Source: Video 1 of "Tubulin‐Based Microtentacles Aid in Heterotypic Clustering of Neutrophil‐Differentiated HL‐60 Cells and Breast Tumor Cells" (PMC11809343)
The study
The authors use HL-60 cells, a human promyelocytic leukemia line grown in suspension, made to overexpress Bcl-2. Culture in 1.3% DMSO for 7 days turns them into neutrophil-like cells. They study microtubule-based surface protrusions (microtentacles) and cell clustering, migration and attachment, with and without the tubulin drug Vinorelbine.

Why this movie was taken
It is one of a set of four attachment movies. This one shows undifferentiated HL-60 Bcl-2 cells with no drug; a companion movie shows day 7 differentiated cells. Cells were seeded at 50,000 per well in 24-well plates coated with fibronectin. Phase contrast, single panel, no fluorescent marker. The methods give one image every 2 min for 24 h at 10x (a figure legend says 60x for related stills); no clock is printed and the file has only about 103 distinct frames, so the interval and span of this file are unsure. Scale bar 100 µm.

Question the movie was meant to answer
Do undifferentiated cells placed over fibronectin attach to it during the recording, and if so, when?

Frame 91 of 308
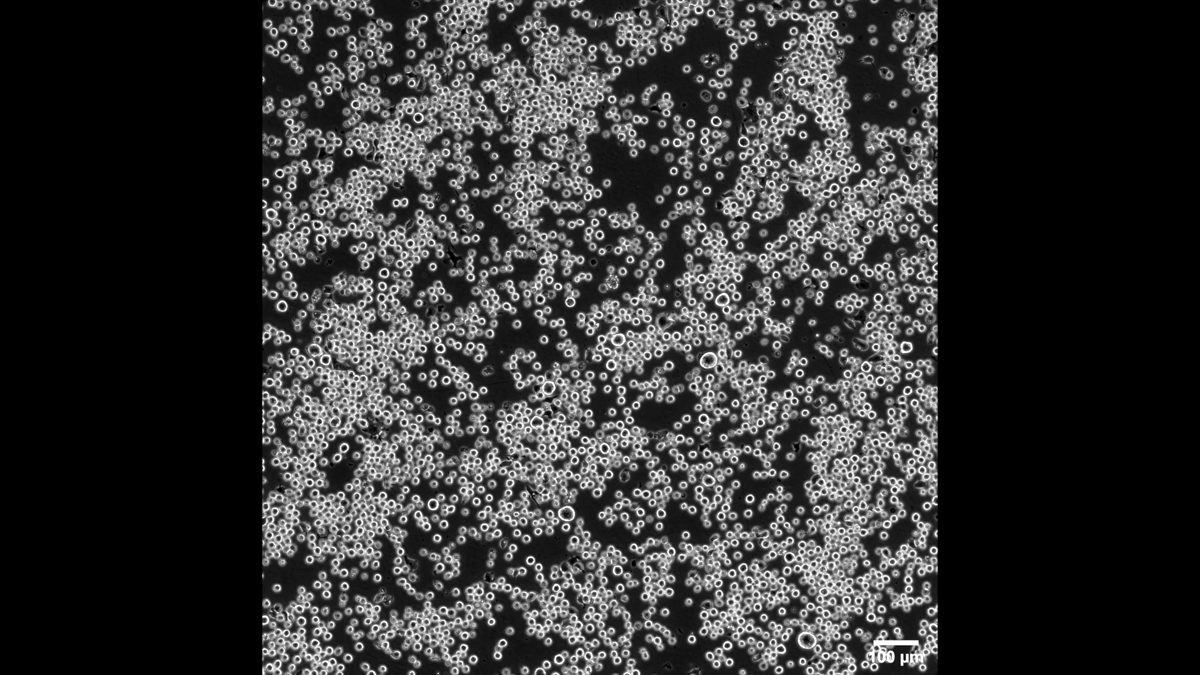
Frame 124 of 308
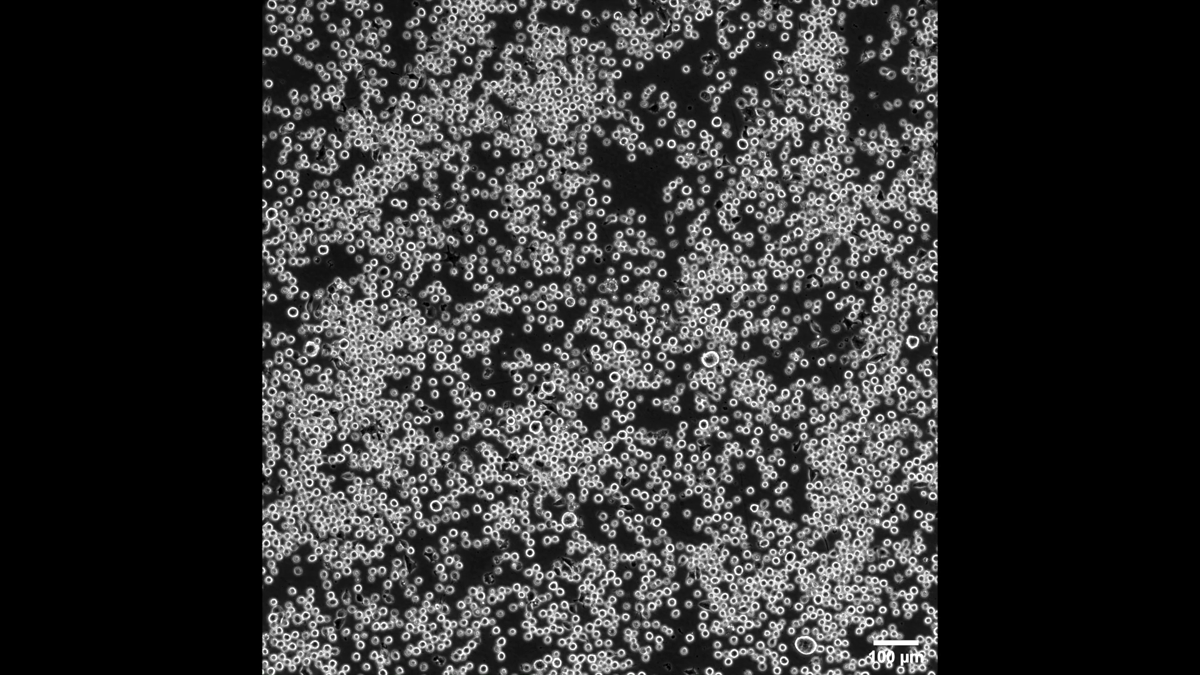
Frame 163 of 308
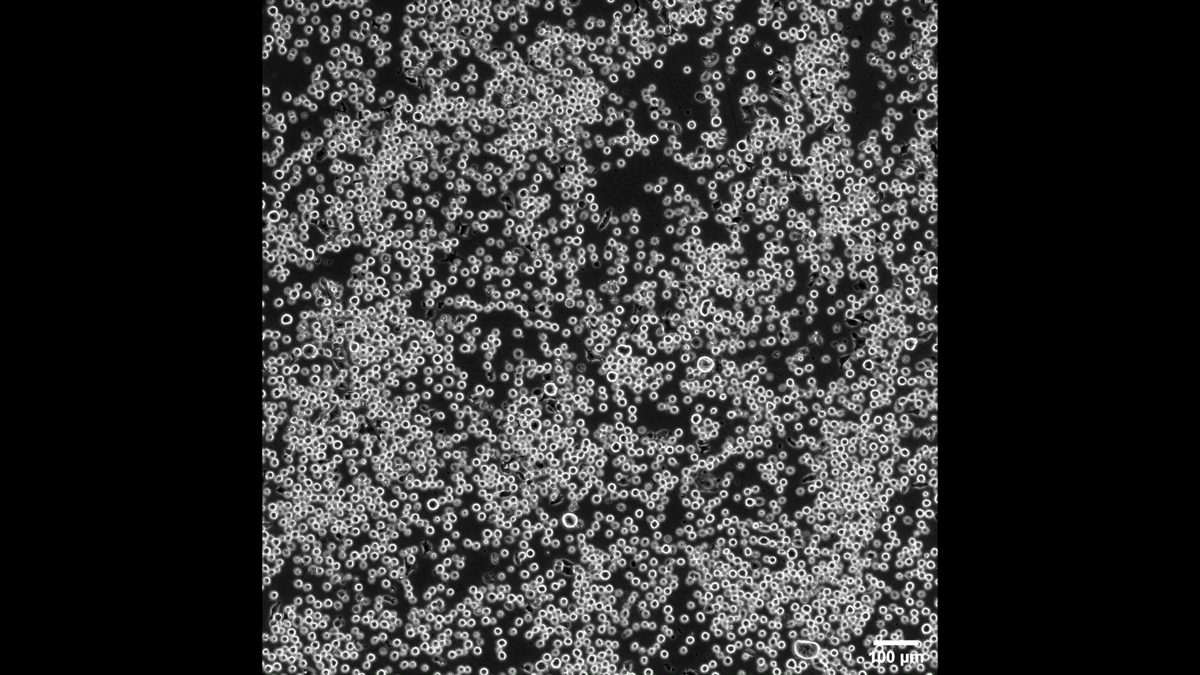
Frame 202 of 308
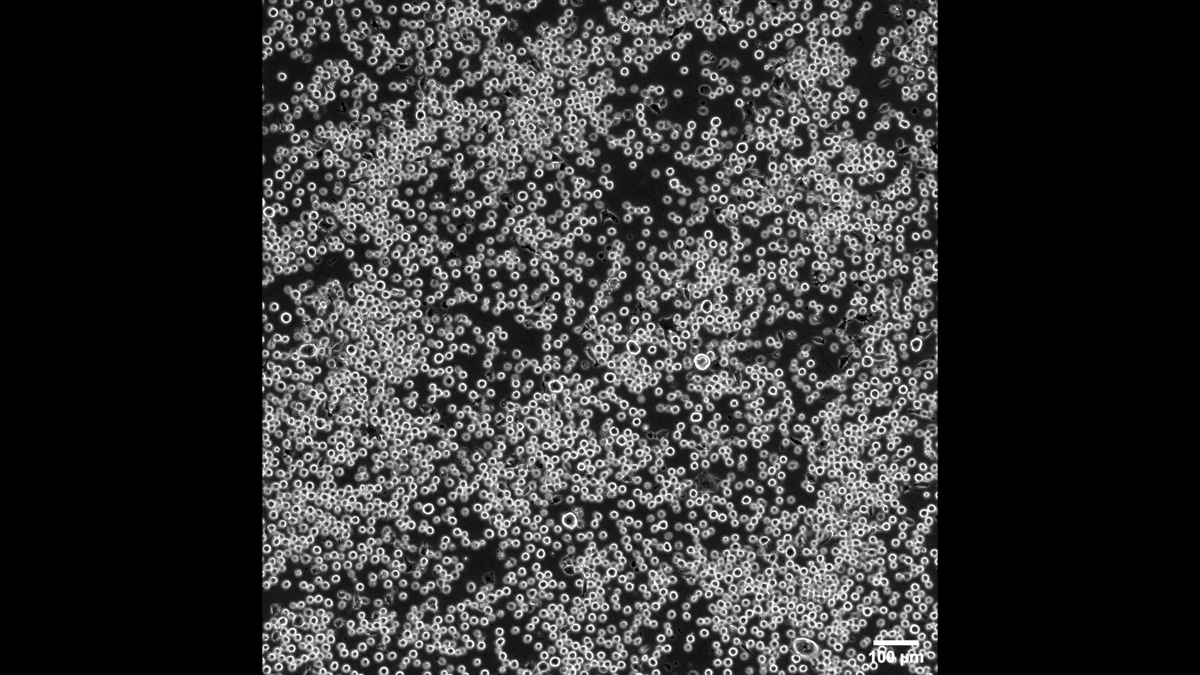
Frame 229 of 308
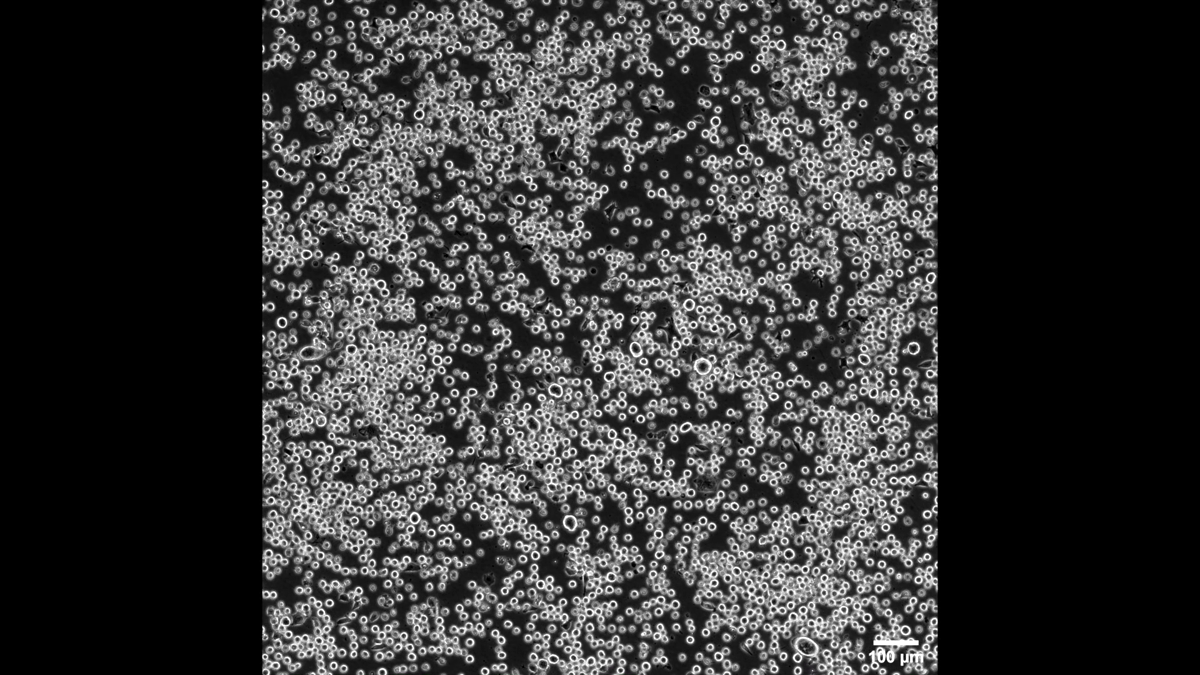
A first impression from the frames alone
An oversized undifferentiated cell flattens into a broad, granular, many-sided sheet and stays spread. Seen: a round, haloed cell about 27 µm across gains a faint fringe by about frames 85-91, loses its halo by about frame 150, and lies as a polygonal sheet about 60 µm across to the end. Most normal-sized neighbours never visibly spread. Known: halo loss with outward growth and straight edges between corners is typical of a lamella held at discrete contacts. Inference: a Bcl-2-protected polyploid cell may have matured toward an adherent, macrophage-like state without an inducer. Slow flattening of a dying giant cell is the main alternative. The spread shape is also unlike the small, dark, spindly or star-shaped attached cells, so there may be two kinds of attachment.

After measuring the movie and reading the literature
One giant leukemia cell flattens onto the plate
In a dish of leukemia cells said to stay unattached, one oversized round cell gradually flattened into a broad, many-sided sheet and stayed flat, while most other oversized cells in the same field stayed round or only partly flattened.

Untested first: this movie has no viability, contact, DNA or lineage marker. Whether the cell was alive, truly adherent, polyploid or maturing cannot be shown, and the comparison of spreading in giant and normal cells could not be run in this crowding.

HL-60 cells normally live in suspension, and the paper uses this movie to show that, without DMSO, they do not settle onto fibronectin. For the population that holds: haloed area stays at 20-23% while it falls in the three differentiated movies. One cell in the field nevertheless flattens.

It sits near x 708, y 482 throughout. It starts round and haloed, with a ring radius of 4.5 pixels against a median of 3.0. A fringe appears from about frame 87, projections follow, and the halo response falls from about 100 to below 30 between frames 93 and 153. From about frame 165 it is a gray, granular, five- or six-cornered sheet, about 50-65 µm across, to the end. The observation is confirmed; drift, focus and cell swapping are excluded.

Live attachment and spreading is the best reading, at about 75%. Projections come before halo loss, corners and straight edges persist, and the footprint stays fixed. Against it, the sheet does not clearly grow after about frame 183. The interior changes more than static structures do, but a drifting ghost-like body changes still more, so that motion does not show life. Slow collapse of a dying cell remains possible.

The further idea, polyploid maturation toward a macrophage, is not shown. Of 14 large cells followed by eye, one became this sheet, one of the same ring radius became a dark star, three partly broadened, six stayed round, including two larger ones, and three were lost. Large size alone therefore does not predict spreading, and two kinds of attachment split by size is not supported. In the companion movies the two clearest isolated giants, in S2 and S3, stay round; one large cell in the Vinorelbine movie becomes a broad dark patch.

An ordinary background is available. The source finds 15-20% of undifferentiated cells CD11b positive and a non-zero attachment index, and HL-60 adherent on fibronectin has been assayed before (PMC2843713). The source does not mention this cell and says cells stayed suspended throughout; Figures 2, 3, 5 and 6 do not show it. What is left as new is the time course of one uninduced giant cell. It is a small exception to the paper's sentence, not a demonstrated new cell state, and scores low.

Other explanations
(1) Slow death and collapse of a giant cell (about 18%). For: halo loss, granularity, low contrast, no movement of the cell afterwards, no clear growth after about frame 183; interior motion cannot exclude it. Against: fringe and projections come before halo loss, and the many-sided footprint stays for some 45 distinct frames. The one ghost-like comparator near (706,98), whose identity is unproven, stays rounded at about 25 µm, drifts about 10 px and gains no corners, unlike the target. (2) Polyploid maturation to a macrophage-like state (about 7%). For: size and broad spread form. Against: markers and ploidy unmeasured; 6 of 14 large cells stayed round, two larger than this one; 2 of 2 clear isolated giants in the drug-free differentiated movies stay round. (3) Two kinds of attachment split by size: counted against, because 1 large cell of equal ring radius became a dark star and 3 only partly broadened. Two shapes of spread cell are seen; two kinds of attachment is untested. (4) Contaminating adherent cell, such as a tumor cell line from the same lab (about 5%): weakened by the long round phase to about frame 87, not excluded. (5) Drift, focus change or swapping of cells: excluded by following the ring and then the sheet through the distinct frames.

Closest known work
Nearest opened: PMC2843713 (opened in part): leukemic lines including HL-60 are assayed while adherent on fibronectin, so adhesion of HL-60 without a neutrophil inducer is known; the passages read do not describe giant cells or single-cell spreading over time. PMC11809343 (source, opened in part): same movie; reports no attachment and a CD11b-positive minority. PMC9046281 (opened in part): polyploid giant K562 leukemia cells, and attachment after PMA; different line and an inducer. PMC11053806 (opened in part): untreated HL-60 used as control; no spontaneous attachment in the passages returned. PMC7044446 (not opened, abstract): chemically induced macrophage-like HL-60/S4. PMC5343895 (not opened, abstract): radiation-induced giant solid-tumor cells stay adherent and viable. Left as new: only a time course of one uninduced, oversized HL-60 Bcl-2 cell spreading on fibronectin. Searches match titles and abstracts only, so absence is weak evidence.

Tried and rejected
Spreading frequency in giant versus normal cells, the refutation test named by the first reader, could not be run: normal cells are too crowded to track singly. Dark patches of at least 15 px (about 67-79 in most late frames, 37 in one) against about 1,900 rings hint at a few percent dark attached cells, but also count gaps in clusters, so no comparison is claimed. Interior motion as a test of life was run and failed to discriminate: a ghost-like body changed more than the target. The target also changed less than the round giant at (806,645), whose correlation fell to 0 at lag 16, partly because that cell moves. First background boxes for motion contained passing cells and were replaced. Azimuthal profiles were contaminated by neighbours and not used for size. The patch and halo measures do separate movies: halo area 20-23% in S1 throughout, but in S2, S3 and S4 it falls from 5.1, 6.8 and 7.4% to minima of 2.1, 2.3 and 4.8%, so non-attachment of the S1 population stands. Time per frame could not be fixed: spreading takes about 26 distinct frames (87 to 165), about 52 min at 2 min per frame or about 6 h if 103 frames span 24 h. A large cell near (718,301) went multi-lobed at frames 99-129 and then seemed to be one cell; not tracked well enough to claim failed division.

